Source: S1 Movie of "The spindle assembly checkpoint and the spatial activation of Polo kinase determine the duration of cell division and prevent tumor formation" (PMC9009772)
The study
The authors study the kinase Polo and the Aurora kinases in asymmetrically dividing neural stem cells (NSCs) of the Drosophila larval brain, using mutants and altered forms of Polo. They film live dissected third-instar brains by spinning-disk microscopy at 25°C.

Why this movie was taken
It compares NSCs with and without normal Polo, and with GFP-tagged Polo variants added to the mutant. Four panels, left to right: control; polo mutant (polo9/polo10, a strong loss of function); polo mutant expressing PoloWT::GFP (normal form); polo mutant expressing PoloT182D::GFP (a phosphomimic intended to be constantly active). Magenta is mCherry::Tubulin (microtubules), driven by Insc-Gal4; green is the GFP-tagged Polo variant, in the two right panels only. The clock is min:s, with 00:00 at nuclear envelope breakdown (NEBD); it runs from -09:00 to 46:30 over 38 frames, about 1.5 min apart. Clips differ in length; a panel turns black once its clip ends. Scale bar 5 µm.

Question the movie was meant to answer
How does mitosis proceed in NSCs of each genotype, how long does it take, and where is each Polo variant found?

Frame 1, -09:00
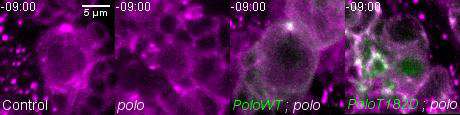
Each panel centres on a neural stem cell in a live larval brain, surrounded by smaller cells that are probably its progeny. Such a cell normally divides asymmetrically, renewing itself and budding off a small ganglion mother cell. In interphase it keeps one active microtubule-organizing centrosome near the apical cortex; before mitosis the other centrosome matures too, and the two build the spindle. Polo drives this maturation and later acts at kinetochores and in cytokinesis. Its activation loop is phosphorylated at T182, so the mutant asks what fails without Polo, and the variants ask whether normal or phosphomimic Polo restores timing and location.

Nine minutes before NEBD, the nuclei still exclude most tubulin and no spindle exists. The control cell has one strong tubulin focus at its cortex, an active, presumably apical, centrosome. The polo cell shows no comparable focus around its nucleus, consistent with weak centrosome maturation, although the centrosome could lie out of plane. PoloWT::GFP coincides with tubulin at a single cortical focus, fills the cytoplasm and is scarce in the nucleus. PoloT182D::GFP instead is concentrated in one nucleus, while an adjacent one stays dark; that difference may reflect cell-cycle stage, and no clear centrosome is visible there yet.

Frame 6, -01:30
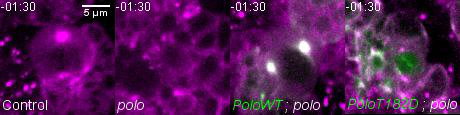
The PoloWT::GFP cell is in late prophase and its centrosomes are maturing. The apical one first gains both Polo and tubulin abruptly, about six minutes before NEBD. A second focus then appears at about -04:30 on another side of the nucleus and strengthens within a few minutes. Polo is known to promote recruitment of pericentriolar material and γ-tubulin, so both centrosomes probably now nucleate far more microtubules. The nucleus still excludes tubulin, so its envelope probably remains intact.

The control's apical centrosome also enlarges, and at -01:30 a small partner first lights up at the opposite, basal side of the nucleus. This fits other neuroblasts, where the basal centrosome stays inactive until prophase (PMC7433902). The polo mutant still builds no comparable focus, strengthening the case for failed maturation.

PoloT182D::GFP stays concentrated in the nucleus, whereas the PoloWT nucleus remains dark. In cultured fly cells the same phosphomimic enters the nucleus about 25 minutes early, because activation-loop phosphorylation exposes a nuclear import signal (PMC5700101), so premature import is the likeliest reason. The T182D cell is not without centrosomes: a tubulin focus grows beside its nucleus from about -06:00 and a fainter one appears opposite by -01:30. Both carry only weak GFP, so these are probably centrosomes maturing poorly with little Polo.

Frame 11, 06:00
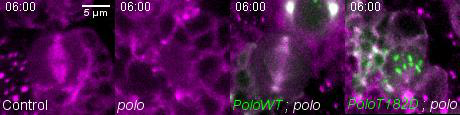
The control and PoloWT::GFP cells build bipolar spindles within about 3 minutes of NEBD. The control's basal centrosome is strong by 00:00, and PoloWT's two centrosomes reach opposite sides by 01:30. Once tubulin enters the nuclear region, microtubules join the two poles.

PoloWT::GFP begins entering the nucleus by 00:00, while tubulin is still kept out, then marks scattered chromosomal foci, presumably kinetochores, by 01:30. These gather at the equator by 03:00, and centrosomal Polo falls. Between 04:30 and 06:00 the equatorial signal is replaced by two weak groups about 5.5 µm apart, each just inside a pole, so sister kinetochores have probably separated and the cell is already in anaphase. The control still looks like metaphase.

The polo cell's nuclear region admits tubulin slowly, filling between about 03:00 and 06:00 rather than within 90 seconds as in the control; no spindle forms. Its envelope may open slowly, or its time zero may be less exact.

PoloT182D::GFP condenses from the nuclear pool into discrete foci around NEBD, so it can bind kinetochores. They brighten but stay scattered. The tubulin focus beside them dims by 04:30, and at 06:00 a faint fan of microtubules spreads from that side toward them. Poorly attached kinetochores probably retain Polo and sustain the checkpoint.

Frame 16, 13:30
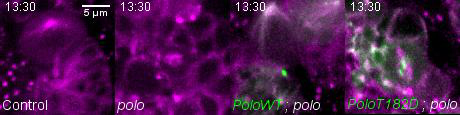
The control and PoloWT::GFP cells leave mitosis, while the other two are only now assembling microtubules. The control begins anaphase at about 07:30, roughly 1.5 minutes after PoloWT. By 09:00 both spindles have elongated, with astral microtubules spreading beneath the apical cortex. PoloWT::GFP briefly fills two regions, probably re-forming daughter nuclei, and also marks the midzone. From 10:30 this becomes a compact spot between the daughters, presumably the midbody, where Polo supports cytokinesis; the control's midzone narrows to a thin bundle by 12:00. The upper nuclear signal fades by 13:30, perhaps through export or degradation. The retained apical centrosome keeps an aster that drapes over the new nucleus. A neighbouring PoloWT NSC repeats the early sequence, with two Polo-rich centrosomes by 06:00 and a spindle by 10:30.

The polo cell gathers tubulin into a small focus in its nuclear region at 09:00, which grows into a compact cluster under 3 µm across. Chromatin-driven nucleation could explain it, but there are no clear poles and no anaphase.

PoloT182D::GFP cells do build a spindle, late and first from one side. At 07:30 a tubulin wedge has its tip where the brighter prophase focus sat and its broad end at the kinetochores, as expected of a half-spindle from one weak centrosome. A second, opposite pole becomes clear only at 12:00. The foci gather along the spindle, so attachment is improving. Persistent foci suggest the checkpoint is still delaying anaphase.

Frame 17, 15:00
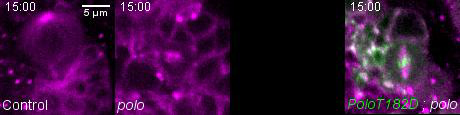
The PoloT182D::GFP cell is now bringing its chromosomes to the spindle equator. At 13:30 its presumed kinetochore foci were still spread along the spindle. By 15:00 they form a more compact group at mid-spindle, with tubulin extending to a pole on either side. PoloWT::GFP reached this arrangement by about 03:00, so the phosphomimic supports alignment, but some 12 minutes late. The strong signal still on the foci, with no anaphase, suggests that some attachments remain unsatisfied and the checkpoint is still on, although the variant might also be slow to leave kinetochores.

The control cell is settling into interphase: its astral fibres have faded into a smooth tubulin haze around a rounded cell body, while one strong focus stays at the apical cortex. This fits the retained active centrosome.

The polo cell keeps its small tubulin cluster, with no poles or chromosome separation evident, consistent with a continuing arrest. The PoloWT::GFP clip has ended, after its cell had already left mitosis.

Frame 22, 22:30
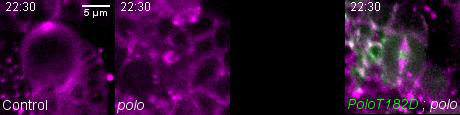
The PoloT182D::GFP cell is probably satisfying its checkpoint at last. Its bipolar spindle persists at about 6.5 µm, shorter than the roughly 8.5 µm of the control and PoloWT. The presumed kinetochore signal stays bright at the equator until about 19:30–21:00, then falls by roughly half by 22:30. Neighbouring cells keep strong GFP, so bleaching alone is an unlikely cause. PoloWT::GFP faded similarly between about 03:00 and 06:00, so the phosphomimic can leave kinetochores, but much later. This weakens the idea that it simply cannot let go. The signal is still a single equatorial band, so anaphase has not clearly begun.

The control cell is rebuilding its interphase nucleus: a tubulin-poor region, faint at 15:00, is distinct by 16:30 and then broadens and darkens, as expected when a sealed envelope imports proteins and swells. Its apical centrosome stays active throughout.

The polo cell's tubulin cluster becomes more rounded, with a dimmer centre by 21:00–22:30. Microtubules may be surrounding unseen chromatin, but they form no clear poles, and the arrest appears to continue.

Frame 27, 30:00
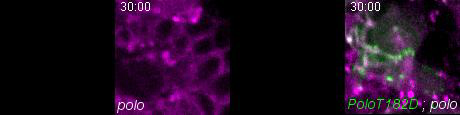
The PoloT182D::GFP cell finally enters anaphase and begins cytokinesis. The equatorial Polo band has split into two groups about 2 µm apart by 24:00 and about 5 µm apart by 25:30, as the spindle lengthens and leaves only a thin midzone. Sister kinetochores have therefore probably separated, and the checkpoint was satisfied between about 22:30 and 24:00. PoloWT::GFP reached this stage by 06:00, so the phosphomimic supports chromosome separation, but some 18 minutes later.

From 25:30 Polo also forms a compact spot at each pole, lasting to 30:00. These begin as arriving kinetochores or centrosomal Polo, and their persistence with polar tubulin makes some centrosomal binding likely. By 28:30 the polar arrays are fading. At 30:00 PoloT182D::GFP marks the division plane, between two halves of the remaining midzone and between a large upper and a smaller lower region. This fits a central spindle or closing furrow in an asymmetric division, and PoloWT::GFP likewise marked the midzone at 09:00. The line continues among neighbouring cells, so part of it is probably not in this cell.

The polo cell keeps only a small, irregular tubulin cluster with no anaphase, consistent with prolonged arrest. The control clip ends after 24:00, with its cell in interphase.

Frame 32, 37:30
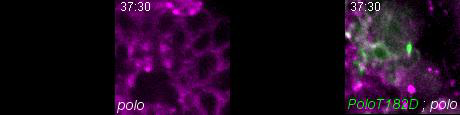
The PoloT182D::GFP cell is completing cytokinesis. As the spindle midzone is squeezed into a narrow microtubule bundle, Polo gathers at its centre: the boundary line gives way to a bright patch at 31:30, then a single compact spot by 33:00, with tubulin extending on both sides. This is presumably the midbody, the site where PoloWT::GFP settled at about 10:30. From anaphase to this spot takes about 9 minutes here and about 4.5 in PoloWT, so late mitosis may also be slow, though these are single cells. By 37:30 the flanking tubulin has faded while the Polo spot persists, as expected when midzone microtubules disassemble but the midbody remains. An oblique tubulin streak in the larger daughter at 33:00–36:00 is probably a remnant of its apical aster. The GFP-filled rounded nucleus beside the division belongs to a neighbour, since it sat there before anaphase.

The polo cell's irregular tubulin cluster stretches into a rod about 4 µm long by 36:00 and breaks into two spots at 37:30, without clear poles or anaphase, so its arrest probably continues. Tubulin foci next to it brighten, but they lie among neighbouring cells where such foci were present from the start; tissue or focal drift could explain the change.

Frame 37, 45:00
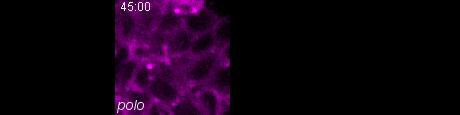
The PoloT182D::GFP cell is finishing its division and returning to interphase. Between 37:30 and 40:30, when its clip ends, the presumed midbody keeps its Polo spot, which shrinks as the bridge probably compacts. The large upper daughter shows a broad, rounded region that excludes tubulin but retains much of its GFP, clearest at 40:30, probably a re-forming nucleus with the phosphomimic already inside. A small rounded cell just across the midbody is probably the ganglion mother cell. If so, asymmetric division succeeds despite the long delay.

The polo cell still shows no bipolar spindle or anaphase 45 minutes after NEBD. Its tubulin cluster has dispersed or left the plane by 39:00–40:30, and from 42:00 only a short strand is visible where it lay. The brightest nearby focus is not its remnant: a similar focus has been beside the neighbouring dark cell since soon after NEBD, shifting as that cell moves. The mutant's microtubule array may be collapsing during prolonged arrest, or the cell may be slipping out of mitosis without division. However, the surrounding cell outlines also shift, so movement out of focus is equally plausible and its arrest can no longer be followed confidently.

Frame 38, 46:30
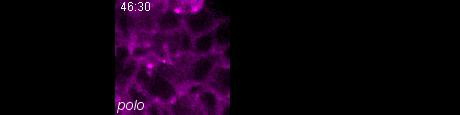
The polo cell still shows no bipolar spindle, anaphase or cleavage 46:30 after NEBD, when its clip ends. Little has changed since 45:00: the short microtubule strand left at the cluster's site has become fainter and irregular. The bright focus nearby, and the tubulin-poor rounded area below it, most likely belong to the neighbouring cell, because a dark cell with a focus on its edge has bordered the mutant throughout and has drifted beneath it. They are therefore poor evidence for a nucleus re-forming after slippage, and the mutant cell's final fate stays open.

Across the movie, PoloWT::GFP entered anaphase by 06:00 and the control by about 07:30, while the PoloT182D::GFP cell did so at about 24:00. The polo cell never visibly divided. In these single examples, the phosphomimic therefore supports kinetochore binding, eventual alignment and cytokinesis, but not timely spindle assembly. Its centrosomal foci carry little Polo, and its spindle grows first from one side, so weak centrosomes probably contribute to that delay; early nuclear enrichment may be why they are weak.

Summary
Neural stem cells divide asymmetrically using two centrosomes that mature before mitosis and organise the spindle. At -09:00 the control and PoloWT::GFP cells already hold one cortical, presumably apical, active centrosome. In PoloWT::GFP, Polo strengthens there by about -06:00 and at a second focus from -04:30; the control's basal focus appears at -01:30. Both cells build bipolar spindles within about 3 minutes of NEBD. PoloWT enters the nucleus just before NEBD, moves to presumed kinetochores and separates into two groups by 06:00, so anaphase has begun; the control follows at about 07:30. PoloWT then marks the midzone at 09:00 and a presumed midbody from 10:30. The control rebuilds a nucleus while keeping its apical centrosome.

The polo cell shows no comparable centrosome. Tubulin enters its nuclear region slowly but forms only a cluster from about 09:00, which later stretches and fragments; no spindle, anaphase or cleavage appears by 46:30, although drift obscures its fate.

PoloT182D::GFP begins nuclear, then binds presumed kinetochores around NEBD. Two tubulin foci beside the nucleus carry little GFP. A half-spindle grows from one side at 06:00–07:30 and is bipolar by 12:00; chromosomes align by 15:00, anaphase begins at about 24:00, and a midbody spot appears by 33:00.

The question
The movie answers this partly. Normal Polo restores timely mitosis: PoloWT::GFP is in anaphase by 06:00 and the control by about 07:30. The polo cell fails to build a bipolar spindle, so its mitosis has no measurable end (06:00, 22:30, 46:30). PoloT182D::GFP permits division, but anaphase comes at about 24 minutes. PoloWT occupies centrosomes (-09:00, -01:30), kinetochores (01:30–03:00), midzone (09:00) and midbody (10:30). T182D is nuclear (-09:00), then at kinetochores (06:00), spindle poles in anaphase (25:30–30:00) and midbody (33:00–37:30), with only weak signal at prophase centrosomes. One main cell per genotype, single planes and drift mean that average durations and the polo cell's fate remain unsettled.

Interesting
1. PoloT182D::GFP is concentrated in the nucleus at least nine minutes before NEBD, whereas PoloWT enters only in the last minute or two. Early import of this phosphomimic is known from cultured fly cells, although in early embryos it is distributed much like PoloWT (PMC5700101). Early import might deprive centrosomes of Polo. The difference is clear in these cells; the causal link is a guess. Adding a nuclear export signal, or tethering T182D to centrosomes, should restore maturation if this is right.

2. The T182D spindle starts late and one-sided. Its wedge narrows to where a Polo-poor tubulin focus lay in prophase, so a weak centrosome probably nucleates the first half-spindle, and the second pole is organised several minutes later. Chromatin- or kinetochore-driven nucleation could still help, because the focus dims at 03:00–04:30 before the wedge appears. I am fairly sure of the sequence, less of the mechanism. Imaging a centriole marker and γ-tubulin, and removing centrioles or augmin, would separate these.

3. T182D leaves kinetochores only after its spindle is bipolar and the chromosomes are aligned, fading mainly between 19:30 and 22:30, just before anaphase. Its release may therefore follow attachment rather than require loss of T182 phosphorylation. I am moderately confident, since focus could affect intensity. Imaging kinetochores and Mad2 with T182D, then depolymerising microtubules, would test whether attachment controls its release.

